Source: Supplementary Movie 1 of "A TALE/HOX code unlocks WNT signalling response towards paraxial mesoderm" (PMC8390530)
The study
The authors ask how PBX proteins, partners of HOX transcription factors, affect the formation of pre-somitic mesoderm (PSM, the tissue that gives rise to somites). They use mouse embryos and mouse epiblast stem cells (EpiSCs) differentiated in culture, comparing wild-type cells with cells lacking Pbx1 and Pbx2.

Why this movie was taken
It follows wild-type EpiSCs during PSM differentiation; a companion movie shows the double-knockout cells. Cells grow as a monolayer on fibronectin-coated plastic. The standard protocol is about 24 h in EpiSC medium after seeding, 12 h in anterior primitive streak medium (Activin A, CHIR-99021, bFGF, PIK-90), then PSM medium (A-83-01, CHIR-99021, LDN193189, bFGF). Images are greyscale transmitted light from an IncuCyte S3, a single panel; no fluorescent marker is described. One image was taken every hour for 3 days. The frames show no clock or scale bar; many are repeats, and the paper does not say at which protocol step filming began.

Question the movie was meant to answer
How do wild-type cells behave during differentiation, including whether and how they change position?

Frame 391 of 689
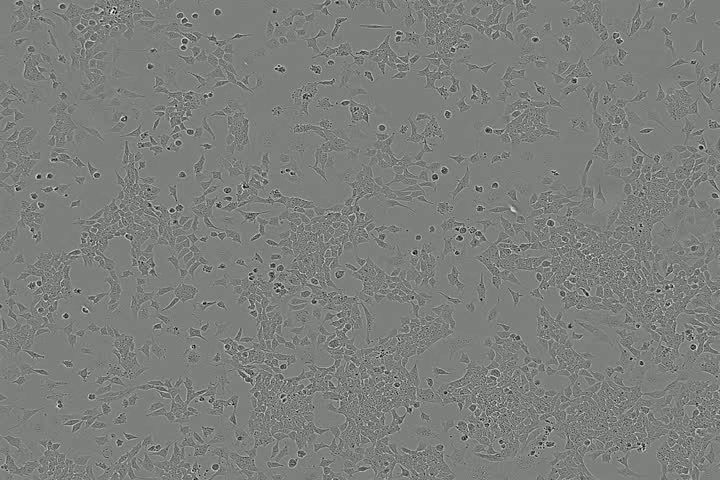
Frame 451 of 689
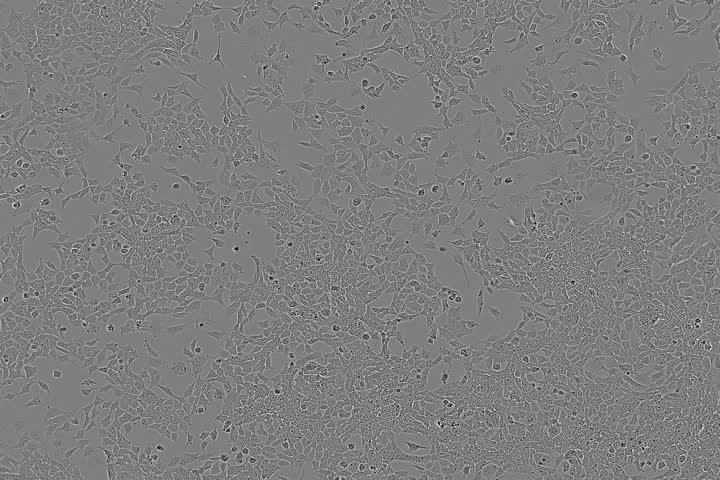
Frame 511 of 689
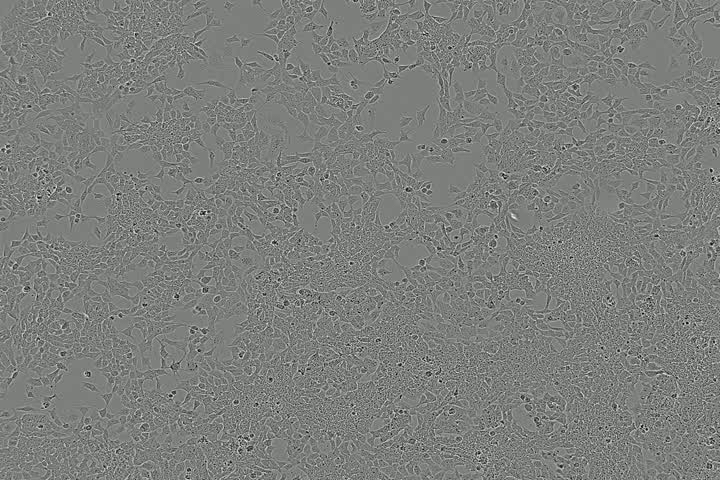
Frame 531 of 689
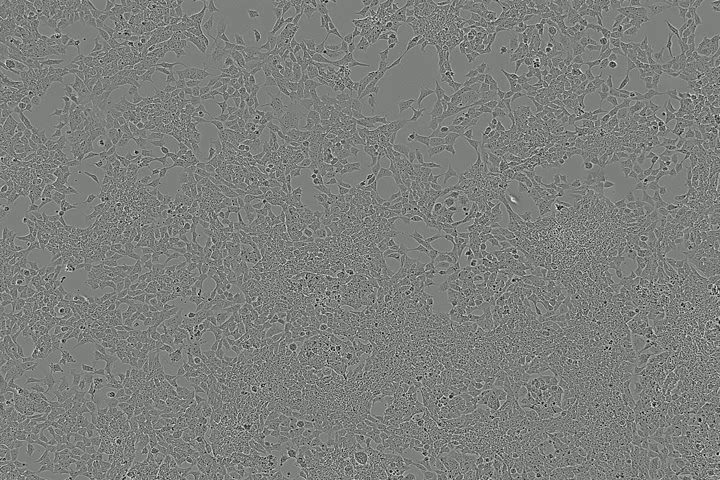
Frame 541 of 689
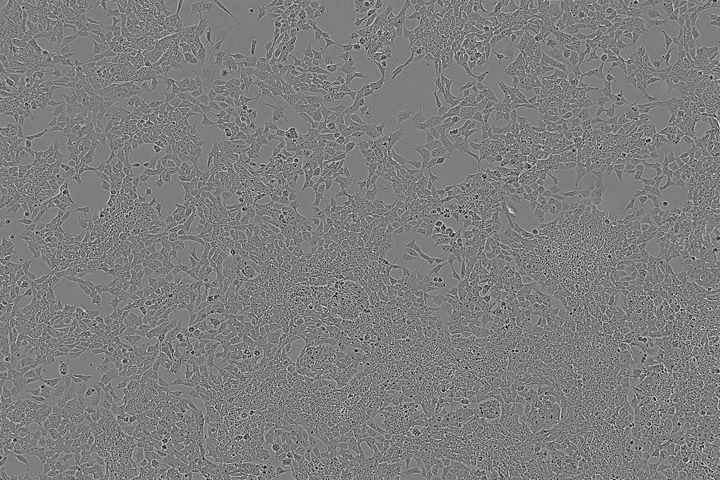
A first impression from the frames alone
The sheet switches from closing gaps to opening and holding them while it crowds. Frames: from about 361 to 511, cells advance from opposite sides and fill gaps many cells wide. From about 531, smooth, concave, rounded holes open or widen in the sparser left and upper regions. The central gap becomes round and stays open for over 12 h by the roughly ten-frames-per-hour estimate, although crowded cells surround it. Knowledge: epithelial gaps only a few cells wide usually close by crawling or purse-string contraction, and a cohesive layer whose contractility exceeds its substrate adhesion can retract like a dewetting film. Inference: about 20 h after the presumed PSM medium swap, cells may gain contractility or lose integrin grip, perhaps as they condense. Cell loss, or a worn or degraded fibronectin coat, could give the same holes.

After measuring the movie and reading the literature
Closing cell sheet reverses and opens holes
In the one film of normal mouse stem cells becoming somite-forming tissue, the cells almost covered the dish and then, about 53 hours in, bare area rose again: 23 of the 26 holes present near the end had grown, although other gaps were still closing; why this happens was not tested.

What is seen. In the one wild-type film, cells spread until only 2.8% of the field was bare at hour 53 (about frame 531); bare area then rose to 9.1% by hour 67. All seven segmentation settings show a fall and later rise and the best break is hour 53. Of 26 late holes, 23 had grown since hour 53, 12 stood where there was no gap at all, and 17 had most of their area covered throughout hours 47-53. Holes part within one or two hours in flat, touching cells. Gaps of equal size, half of which vanished within three hours before hour 53, later mostly persisted or grew.

What narrows it. This is not a switch of every gap: 8 of the 19 gaps present at hour 53 closed by hour 67 and only 5 grew. The upper-centre gap never closed, and many holes are irregular.

What is untested. The cause. Motion of rim cells could not be measured at hourly sampling, no slowing of the sheet was found, and no force, adhesion or nuclear marker exists. Retraction of cells into crowded areas is my preferred reading, because opening starts in thin sheet and 20 of 24 scorable holes were no darker beforehand than the rest of the sheet. Four were, including the largest, and clean detachment is not excluded. The paper's own RNA data show Cdh2, Fn1 and Itga5 higher in wild type than in mutant at 24 h; this suits cohesion and weighs against lost integrin grip or fibronectin, the first reader's alternatives.

A serious caution: in both films the plate position shifts by about 20 pixels at hour 53. Handling or a medium change may have triggered the turn. Slow acceleration afterwards argues against simple tearing, but not against a medium effect.

The Pbx1/2 mutant film keeps closing (43.3% to 28.4%), and 0 of its 18 late holes were new in this sense. Its scattered colonies never approach wild-type cover, so this does not show that PBX is needed.

The paper cites the films only for migration. Figs 3h and 7c contain uncommented stills with one hole or dark areas. Supplementary Fig. 6b was not available. The nearest opened work is fibroblast condensation and active dewetting, with monolayer holes on soft gels and zebrafish presomitic mesoderm solidification. What remains new is a timed net reversal in this culture, seen once. It needs replicate wells, an undisturbed plate, tracked nuclei and density-matched mutants.

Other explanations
Percentages for retraction, death and coat are for immediate cause; the trigger in 2 is separate.

1. Death or detachment: about 20%. For: debris collects in and around holes late, and 4 of 24 holes, including the largest, were darker than the sheet before opening. Against: 20 of 24 were not; clean first opening in a check. Clean detachment of live cells between hourly images cannot be excluded.

2. Plate handling or medium change as trigger: about 40%. For: about 20 px jump in both films at h52-53, mostly reversed at h54, and the break at h53. Against: opening accelerates over 14 h; the DKO with the same jump does not open. Other jumps occur at h1-2, h19 (WT only) and h28, so a jump does not prove a medium change. The start of filming in the protocol is unknown.

3. Loss of fibronectin coat: about 10%. Against: Fn1 and Itga5 are high in WT and the DKO still spreads. Local loss untested.

4. Segmentation, drift, contrast or focus: under 3%. Seven settings and realignment agree, as does direct viewing.

5. Absence in DKO due to low density and not genotype: at least as likely as genotype; untested.

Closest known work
Nearest opened: PMC8478414 (passages). Rat fibroblast monolayers condense and retract on soft substrates, needing contractility and cell adhesion; it compares this with active dewetting of MDA-MB-231 monolayers with inducible E-cadherin (Perez-Gonzalez 2019, not opened). Same: a cohesive mesenchymal-type layer retracts. Differs: confined patterns, soft gel, no differentiation, no closing-then-opening course.

PMC13469578 (opened): model of spontaneous, persistent holes, citing MDCK on soft gels. Differs: epithelium; stiff substrates preserve confluence there, whereas this is plastic.

PMC12633790 (opened): zebrafish PSM solidifies by slower cells and more Cadherin 2 and fibronectin/integrin alpha5 adhesion. Same tissue; differs: in vivo, no holes; I found no slowing here.

Abstract only: PMC3142108 (mouse PSM induces integrin alpha5), PMC13404738 (partial EMT closes gaps).

Left as new: a timed net reversal from gap closing to hole opening in a nearly covered wild-type PSM culture on coated plastic, in one film.

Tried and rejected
Absolute-threshold SD segmentation undercounts late holes but shows the same dip and rise. PIV gave too few valid vectors. Local frame-to-frame correlation showed no slowing. Early speck alignments failed or clipped and were redone. Global dark-body counts were near zero and uninformative; replaced by local dark fraction. In the DKO, about-to-open pixels were darker than the sheet (0.0150 against 0.0054 at h47-53), so dark bodies can accompany opening there. The DKO's best break was h49 with a poor fit (SSE 56.9 against 117.5), so a shared h53 turn is not established there. Rejected: 'all holes rounded', 'all gaps switch', 'central gap simply held open'.

